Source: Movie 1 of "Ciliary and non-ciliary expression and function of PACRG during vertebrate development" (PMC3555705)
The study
The authors map where PACRG is expressed in frog, mouse, rabbit and zebrafish embryos, and test what it does in Xenopus laevis, including in the setting up of left-right asymmetry.

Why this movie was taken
To see PACRG in living cells. mRNA for PACRG fused to the fluorescent protein eGFP (green) was injected into four-cell embryos. Left panel ("st.17"): gastrocoel roof plate, a tissue whose cells carry single cilia, seen from above; without a label, its cilia could not be filmed in this view because the cells are thick and yolky. Right panel ("st.25"): multiciliated skin. The first frame is not a time point: it is a maximum intensity projection of each time-lapse, adding up all positions of the signal over time. The rest plays in real time; the methods give 62 frames per second for filming cilia. No clock or scale bar is visible in the frames supplied.

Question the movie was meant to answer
Where is the green signal in each cell type, and what movement, if any, can be followed with it?

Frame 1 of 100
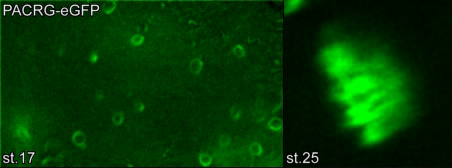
The gastrocoel roof plate and the embryonic skin both move fluid with motile cilia, but in different ways. In the roof plate, each cell carries one cilium; in other work these rotate, tilted toward the posterior, and drive the leftward flow that breaks left-right symmetry. Skin multiciliated cells bear many cilia that beat back and forth in coordination, sweeping fluid along the embryo. Dynein motors slide the axoneme's microtubule doublets to bend each cilium, and PACRG is known from other species as a doublet-associated protein. The fusion therefore tests whether PACRG enters these cilia and makes their motion visible above thick, yolky cells.

This projection sums positions over time. In the roof plate, PACRG-eGFP traces scattered, separate small rings, as expected if one labelled cilium per cell swept a closed orbit. The hollow centres suggest signal near the tip, or a focal plane cutting through the cone swept by a whole labelled cilium. Fixed ring-shaped structures remain possible until the live frames, as does either direction of rotation. A few compact spots may be cilia that move little. In the skin, PACRG-eGFP fills a dense, streaked tuft, probably many overlapping cilia smeared by beating; single cilia and stroke direction cannot be resolved.

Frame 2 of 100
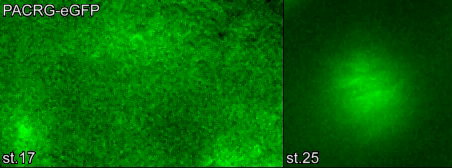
The live view begins here, so the difference from the projection is a change from summed positions to one moment and not a biological change. In the roof plate, none of the orbits stands out as a closed ring. This is what a single cilium sweeping its path should look like, because at any instant it occupies only one part of the circle. It weakens the idea of fixed ring-shaped structures, but does not exclude it: the noise, probably made worse by light from cytoplasmic PACRG-eGFP in the thick cells, could hide faint rings. One compact spot stays bright where the projection also had signal, so it may be a cilium that moves little or a non-ciliary accumulation.

In the skin cell, PACRG-eGFP forms a rounder, more diffuse patch crossed by fine, roughly parallel streaks, probably aligned cilia or bundles caught at one phase of the beat. One frame cannot give rotation or stroke direction.

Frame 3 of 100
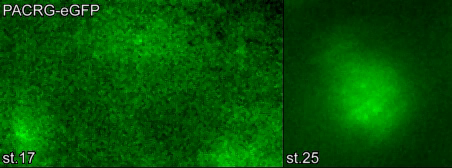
The skin cell's cilia have moved to a different phase of their beat. In the previous frame PACRG-eGFP marked nearly parallel streaks. Now these have broken up, the brightest signal has shifted to one side of the tuft as a few short clumps, and a faint haze reaches beyond its opposite edge. Such a rearrangement between successive frames fits dynein-driven bending better than the cell or its cytoplasm changing shape. The clumps are probably ciliary bundles seen more end-on, or bases and tips in focus, while the haze may be cilia reaching outward above the focal plane. A focus shift could contribute, and two positions cannot separate power from recovery stroke.

In the roof plate, PACRG-eGFP at most ring sites moves to another part of the rim, by very roughly half a turn in this one step (10 of 12 sites). The shift barely exceeds the noise at any single site, but its agreement between sites favours labelled cilia sweeping orbits over fixed rings. A step near half a turn cannot show direction. The compact spot stays within a small area, and two frames cannot separate a stationary accumulation from a cilium with a small excursion.

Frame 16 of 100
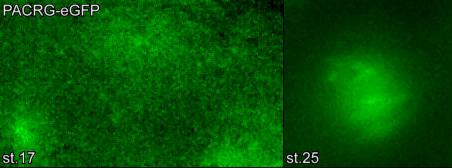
The skin cell's cilia beat about once every two frames, near 30 strokes per second at 62 frames per second. In almost every step the PACRG-eGFP tuft switches between reaching past one flank with faint streaks and drawing into a compact patch, while its base stays in place, so cilia bend over a stationary apical surface. Toward the end the reach passes to the other set of alternate frames, as expected if the beat is not exactly two frames long, and short bundles and a small loop now mark that flank. Other work found about 22 strokes per second in skin of slightly older Xenopus embryos (PMC8233316). With two samples per stroke, gradual changes between alternate frames do not show real speed, and stroke direction stays open.

In the roof plate, single frames look noisy, but the PACRG-eGFP at each of twelve ring sites advances in the same sense, about 22-29 turns per second. This is direct evidence that labelled cilia rotate. The sense is clockwise in this view if they turn fewer than 31 times per second; faster counterclockwise rotation would look the same. Clockwise agrees with other work on this tissue (PMC8446035). The fainter spot lies on one of these rings and hops between opposite sides. The bright spot swings over a short distance near 30 times per second, so it is probably also a moving cilium. Broad fixed glows are probably cytoplasmic protein.

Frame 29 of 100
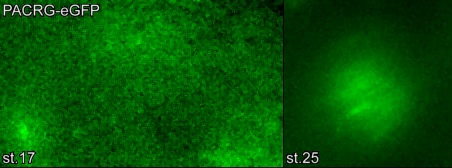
The skin cell's cilia beat steadily through this interval, at close to one stroke every two frames. Alternate frames resemble each other: in one set PACRG-eGFP streaks reach past a flank of the tuft while an oblique bundle brightens on the opposite side, and in the set between them the tuft is compact, with parallel oblique streaks across its middle. Each set changes only gradually, including the bundle that sharpens near the tuft's edge, but every single step is a large change, so the cilia neither slow nor pause. The shared slant of the streaks suggests that neighbouring cilia bend or stand in common rows. Sampling about twice per stroke leaves the stroke direction open.

In the roof plate, the cilia on the twelve ring sites keep rotating in the same sense, at roughly 23-30 turns per second and clockwise in this view under the assumption already given. The fainter spot's flicker is this rotation: its PACRG-eGFP is brighter on one side of its ring and dimmer on the other, which it occupies in alternate frames. The bright spot keeps swinging over a short distance within its glow.

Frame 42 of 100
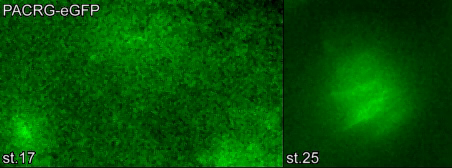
The skin cell's cilia keep beating about once every two frames, and the sampled part of the beat drifts. In alternate frames PACRG-eGFP reaches past one flank; this reach grows into a faint flare, probably a group of cilia swung out flat over the neighbouring cell, then fades and gives way to two tapering streaks that splay apart. In the frames between, the tuft is compact with a bright oblique bundle. The flare therefore recurs once per beat and is not a single sweep. The two regions brighten in opposite phase, which could come from groups bending out of step, as in the metachronal waves of other ciliated cells, but the same cilia passing from one region to the other would do this too. The stroke direction is not established.

In the roof plate, all twelve ring sites continue to show rotation in one sense, at about 24-29 turns per second. The fainter spot's change between point and short streak is its cilium sampled on opposite sides of the orbit, with some sweep during each exposure. The bright spot still swings within its glow, near 30 times per second.

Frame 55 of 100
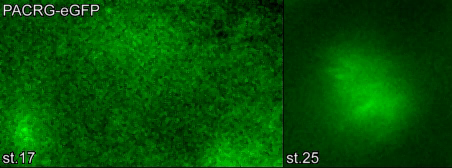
The skin cell's cilia keep beating, but alternate frames differ less for part of this interval, and then the clear alternation returns. At first PACRG-eGFP stays in a fairly compact patch in most frames, with small shifts of its streaks. Later, fine streaks reach past one flank in every second frame while the tuft rounds up in between. The reach now falls in the opposite set of alternate frames from before, so the beat has slipped about half a cycle against the sampling. The weaker contrast is therefore probably the sampling passing through less distinct phases of the beat, although looser coordination between cilia would also lower it. The tuft's base does not drift. The apparent slow reach to one side is not a slow stroke, and stroke direction stays open.

In the roof plate, the cilia on the ring sites rotate as before, in one sense and at about 23-29 turns per second, so the weaker alternation in the skin is not a change in the recording. The fainter spot keeps hopping between opposite sides of its ring, and the bright spot swings in place.

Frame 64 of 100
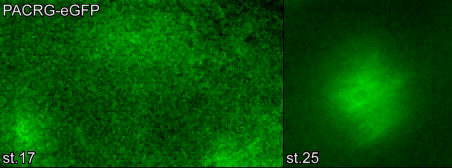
The skin cell's cilia repeat a recognisable two-frame cycle, reaching out to one side and drawing in at the next step throughout the interval. In every second frame PACRG-eGFP streaks project past one flank while an oblique band on the opposite side condenses into a bright bundle; in the frames between, the tuft is compact. The interval ends in a compact state with parallel streaks. The reach looks similar each time it returns, so the cilia pass through nearly the same configuration on each beat, near 30 strokes per second. Two samples per stroke show that the beat repeats but not whether one half of it is faster, so asymmetry and stroke direction stay open.

In the roof plate, the ring-site cilia keep turning in the same sense, at about 22-29 turns per second. Their rates differ from cell to cell, so these cilia are not locked to one common rhythm. The fainter spot continues to alternate between the brighter and dimmer sides of its ring, and the bright spot swings in place.

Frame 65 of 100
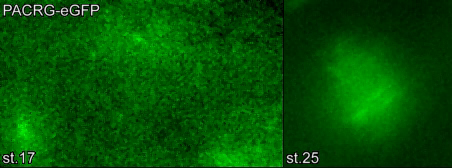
The skin cell's cilia swing from the compact to the extended half of their beat within a single frame step, about 16 ms. The parallel PACRG-eGFP streaks across the middle of the tuft dissolve into haze, a faint reach spreads past one flank, and two short, bright bundles appear near the opposite edge. These bundles keep roughly the same oblique orientation as the lost streaks, so the cilia or their rows probably share an axis even as the brightest group changes. A different set of cilia may have reached the focal plane, as expected if groups beat out of step, but the same cilia swinging sideways would look similar. One step cannot show a travelling wave or stroke direction.

In the roof plate, the ring-site cilia advance together by roughly 0.4 of a turn in this step (10 of 12 sites). The fainter spot's reappearance is part of this: its PACRG-eGFP moves from the dim to the bright side of its ring.

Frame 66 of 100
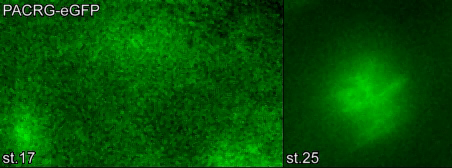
The skin cell's cilia rearrange again within one frame step, and this time the tuft draws in on one side as it reaches out on another. The PACRG-eGFP haze that extended beyond one edge retreats, the two edge bundles lose their contrast, and several short bundles brighten in the middle of the tuft. At the same time, one tapering streak projects past the flank, probably a few cilia lying together and swung out flat. That streak keeps the oblique orientation of the lost bundles, but some central bundles run at a steep angle to it, so a shared axis holds for only part of the tuft. Groups at different points of the beat would give this mixture, as would cilia crossing at different depths. Stroke direction stays open.

In the roof plate, most ring-site cilia move on by about half a turn, less uniformly than in the last step. The fainter spot has not sunk out of view: its PACRG-eGFP now lies on the opposite, dimmer side of its ring.

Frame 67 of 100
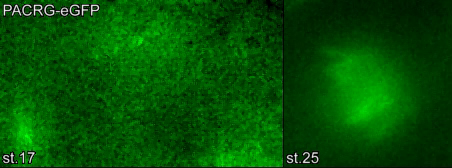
The skin cell's cilia return to the extended half of their cycle, again within a single frame step. The central PACRG-eGFP bundles and the streak that projected past the flank are gone. Instead, a faint tapering streak reaches beyond one edge, while a broad oblique band brightens on the opposite side of the tuft, with only diffuse signal between. This pairing of a side reach with an opposite band resembles the state two frames ago, as a beat of about two frames predicts. Its return shows that the different parts of the tuft keep their relation from one beat to the next, although this could reflect groups out of step, one group crossing both regions, or cilia crossing the focal plane at different depths. The stroke direction remains open.

In the roof plate, the ring-site cilia advance by roughly 0.4 of a turn. The fainter spot is back on the bright side of its ring, two frames after it last stood there, and the bright spot changes shape within its glow.

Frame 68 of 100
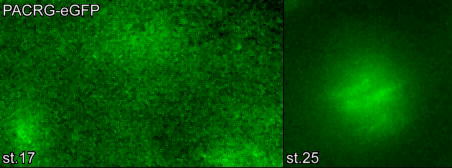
The skin cell's cilia draw in abruptly, completing another two-frame cycle. The PACRG-eGFP streak reaching past one edge is gone, the opposite oblique band no longer stands out, and the signal gathers into a compact, brighter central patch crossed by short oblique bundles. Both sides change in the same step, so much of the tuft takes part, probably as cilia swing more upright or cross the focal plane together. The compact state follows the extended one after a single step, about 16 ms, so each half of the beat is caught only once. A fast power stroke and a slower recovery could not be told apart at this sampling, and the stroke direction remains open.

In the roof plate, the ring-site cilia advance by nearly half a turn. The fainter spot returns to the dim side of its ring, and the bright spot shifts within its glow.

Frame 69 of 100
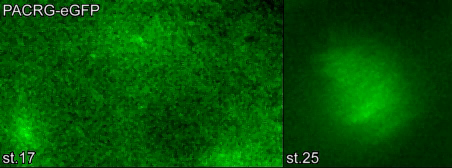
The skin cell's cilia reach out again one frame step after drawing in. The compact PACRG-eGFP patch spreads into a broad tuft, with faint, fine streaks extending past one edge and a bright oblique band on the opposite side, probably cilia lying flat in focus there. This resembles the arrangement two frames ago, although the reach is broader now, so the tuft has gone from extended to compact and back in two steps. At 62 frames per second that is about 32 ms, or some 30 strokes per second, a little faster than the roughly 22 per second measured in skin of slightly older Xenopus embryos (PMC8233316). The broader reach shows that the phase caught is not identical each time. The stroke direction remains open.

In the roof plate, the ring-site cilia advance by roughly 0.4 of a turn in their common sense. The fainter spot is again on the bright side of its ring, and the bright spot shifts in its glow.

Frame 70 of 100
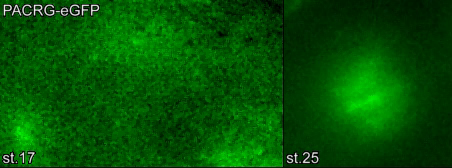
The skin cell's cilia draw in again after one frame step, keeping up the alternation of extended and compact. The faint PACRG-eGFP streaks reaching past one edge are lost and the tuft rounds up, while the broad oblique band on the opposite side gives way to a sharper, narrower bundle lying further inward. Probably most cilia have swung upright or out of focus, and a few adjacent ones lie flat together in the focal plane.

This supports a steady beat of about two frames, near 30 strokes per second. This compact state is not a copy of the last one, which had several short bundles, so the beat does not match the sampling exactly, or different cilia come into focus. Stroke direction remains open.

In the roof plate, the ring-site cilia advance by roughly 0.4 of a turn. The fainter spot moves to the dim side of its ring, which is why it seems to sink into its glow.

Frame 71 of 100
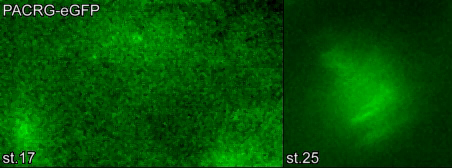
The skin cell's cilia reach out once more, in step with their two-frame cycle. A faint PACRG-eGFP streak projects past one flank of the tuft, while the single inward bundle gives way to a broader set of roughly parallel streaks nearer the opposite edge. This again fits a beat near 30 strokes per second, but that is close to the sampling limit, so a beat slightly above or below half the frame rate would look the same and the stroke direction cannot be read.

The edge streaks run across the direction of the reach. They may therefore be not only cilia lying lengthwise, but also rows of neighbouring cilia at the same phase, seen as a band; the frames cannot separate the two.

In the roof plate, the ring-site cilia advance by roughly 0.4 of a turn, at 10 of 12 sites. The fainter spot returns to the bright side of its ring, and the bright spot shifts within its glow.

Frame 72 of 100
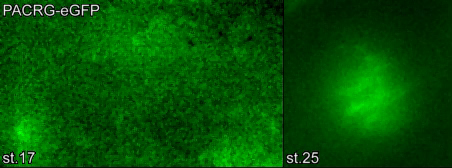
The skin cell's cilia draw in again within one frame step. The PACRG-eGFP streak that projected past the flank is gone, and the tuft is brighter and rounder, crossed by several short oblique streaks further inward than the edge band they replace. The streaks keep roughly the same slant in both states. This slightly favours rows of cilia at the same phase, since single cilia seen lengthwise would be expected to change angle as they swing, but different cilia coming into focus would look similar.

This compact state shows several streaks where the last one had a single narrow bundle. The beat is therefore probably not exactly two frames long, or its phase varies across the cell. Stroke direction stays open.

In the roof plate, the ring-site cilia advance by roughly 0.4 of a turn, at 10 of 12 sites. The fainter spot's PACRG-eGFP crosses to the dim side of its ring, and the bright spot shifts within its glow.

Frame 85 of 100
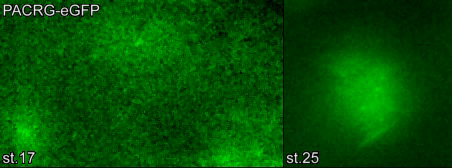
The skin cell's cilia keep beating about once every two frames, with their phase drifting slowly against the sampling. Frames an even number of steps apart look alike: in one set the tuft is compact, with PACRG-eGFP streaks that sharpen gradually. In the other set it is extended, with faint streaks reaching past one edge and a bright oblique band opposite. At two-frame spacing this extended form changes only gradually. The band dissolves into haze, then a sharp, tapering bundle emerges at the tuft's outer edge, probably a few cilia lying flat in focus.

These gradual changes show successive beats caught at slightly different phases, not slow movement of cilia within a beat. The apparent order of movement could even be reversed, so stroke direction stays unresolved.

In the roof plate, the cilia on the twelve ring sites keep rotating in their common sense, at about 22-28 turns per second. The fainter spot's switching between point and short streak is its cilium on opposite sides of the ring, and the bright spot swings in place near 30 times per second.

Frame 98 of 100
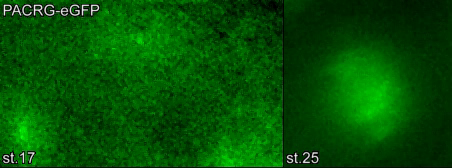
The skin cell's cilia keep beating close to once every two frames, and their sampled phase drifts far enough to change which frames catch the reach. At first the PACRG-eGFP streaks past one flank appear in one set of alternate frames, while the other set shows a bright oblique bundle across the tuft. The tapering edge bundle dissolves, and a short clump condenses beside parallel oblique streaks where the reach had been caught. By the end the signal along the flank appears in the opposite set of frames. Such a half-beat slip means the beat is near, but not exactly, two frames long, about 30 strokes per second or slightly more. The gradual migrations are therefore not real-time ciliary movement, and stroke direction stays unresolved.

In the roof plate, the ring-site cilia continue to rotate in one sense, at about 24-29 turns per second, so rotation rests on the live frames as well as on the projection's rings. The fainter spot keeps alternating between the two sides of its ring, and the bright spot swings in place.

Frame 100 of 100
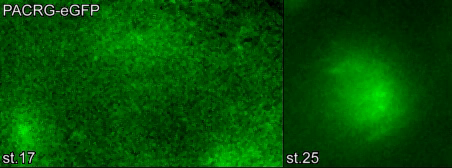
The skin cell's cilia complete roughly one more beat, ending near the phase where the interval began. PACRG-eGFP is first brightest along one flank. One frame later the signal stands out across the tuft as two short oblique bundles, and then it returns to the first flank while a faint streak reaches past the opposite edge. The match after two frames is close but not exact, as expected if the beat lasts slightly more or less than two frames. Different groups of cilia reaching focus could contribute, and stroke direction remains unresolved.

In the roof plate, the cilia on nearly all ring sites advance by about 0.4 of a turn in each of these two steps, so together they go most of the way round. The fusion thus labels moving cilia in both tissues. The common sense is clockwise in this view if the cilia turn fewer than 31 times per second, as in other work on the frog roof plate, where posterior tilt and clockwise rotation drive leftward flow (PMC8446035). At more than 31 turns per second the same frames would mean counterclockwise rotation, so the sampling alone does not prove handedness.

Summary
Roof-plate cells carry one motile cilium each, and skin multiciliated cells carry many; dynein-driven bending of their axonemes moves fluid. Frame 1 sums positions over time: PACRG-eGFP forms scattered rings in the roof plate and a dense, banded tuft in the skin. The 99 live frames span about 1.6 s if every recorded frame is shown at 62 per second.

The skin cell's tuft stayed anchored and switched between reaching past one flank and drawing in at almost every step of the live movie. Its main rhythm is about 30 strokes per second, close to the sampling limit. The set of alternate frames that shows the reach changes about every 30-45 frames, as the beat slips against the sampling. Apparent slow movements are stroboscopic.

In the roof plate, single frames are too noisy to follow by eye, but at twelve ring sites the signal advances steadily around the rim, by about 0.4 of a turn per frame. All twelve turn in the same sense, at about 23-28 turns per second, for the whole movie. The fainter flickering spot is one of them, seen on opposite sides of its ring. The bright spot swings in place near 30 times per second and is probably also a moving cilium.

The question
The movie answers most of it. In the skin cell, PACRG-eGFP labels ciliary bundles (frames 42, 66, 71), with diffuse signal that may be cytoplasm or out-of-focus cilia. Rapid beating can be followed; stroke direction cannot. In the roof plate, the fusion labels single cilia and makes their rotation measurable, with broad glows that are probably cytoplasmic. Rotation is clockwise in this view if the cilia turn fewer than 31 times per second, which agrees with other work on this tissue (PMC8446035); faster counterclockwise rotation, at 33-39 turns per second, would look the same. Neither cell type shows whether the protein lies along the whole axoneme, at the tip or at the base. Without an unfused eGFP control, specific binding is not shown.

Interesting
1. Roof-plate cilia share a sense of rotation but not a rate, and their rings differ in size, roundness and brightness around the rim (frame 1). Cilia may differ in length, tilt or motor activity, or stay better focused in part of the orbit. Confidence is high for the different rates, moderate for ring shape, low for the cause. Test: faster imaging at several focal depths, with ring shape compared to the anterior-posterior axis.

2. One compact spot in frame 1, apart from the broad glows, shows no consistent turning in the live frames, although its brightness varies. It may be an immotile cilium, a cilium pointing at the viewer, a basal body or a protein aggregate. In other work, cilia at the lateral borders of this tissue are immotile (PMC8446035), but its place in the tissue is not shown here. Confidence is low. Test: co-label axonemes and basal bodies, and vary the mRNA dose.

3. The skin tuft keeps oblique bands when positions are summed (frame 1) or averaged over the live frames, at nearly the same slant as in single frames (42, 71). Because the sampled phase drifts through the beat, selective sampling is a less likely cause; cilia may stand in rows or share preferred positions. Confidence is moderate for the bands, low for the cause. Test: film at several hundred frames per second, then image basal bodies in the same cell.

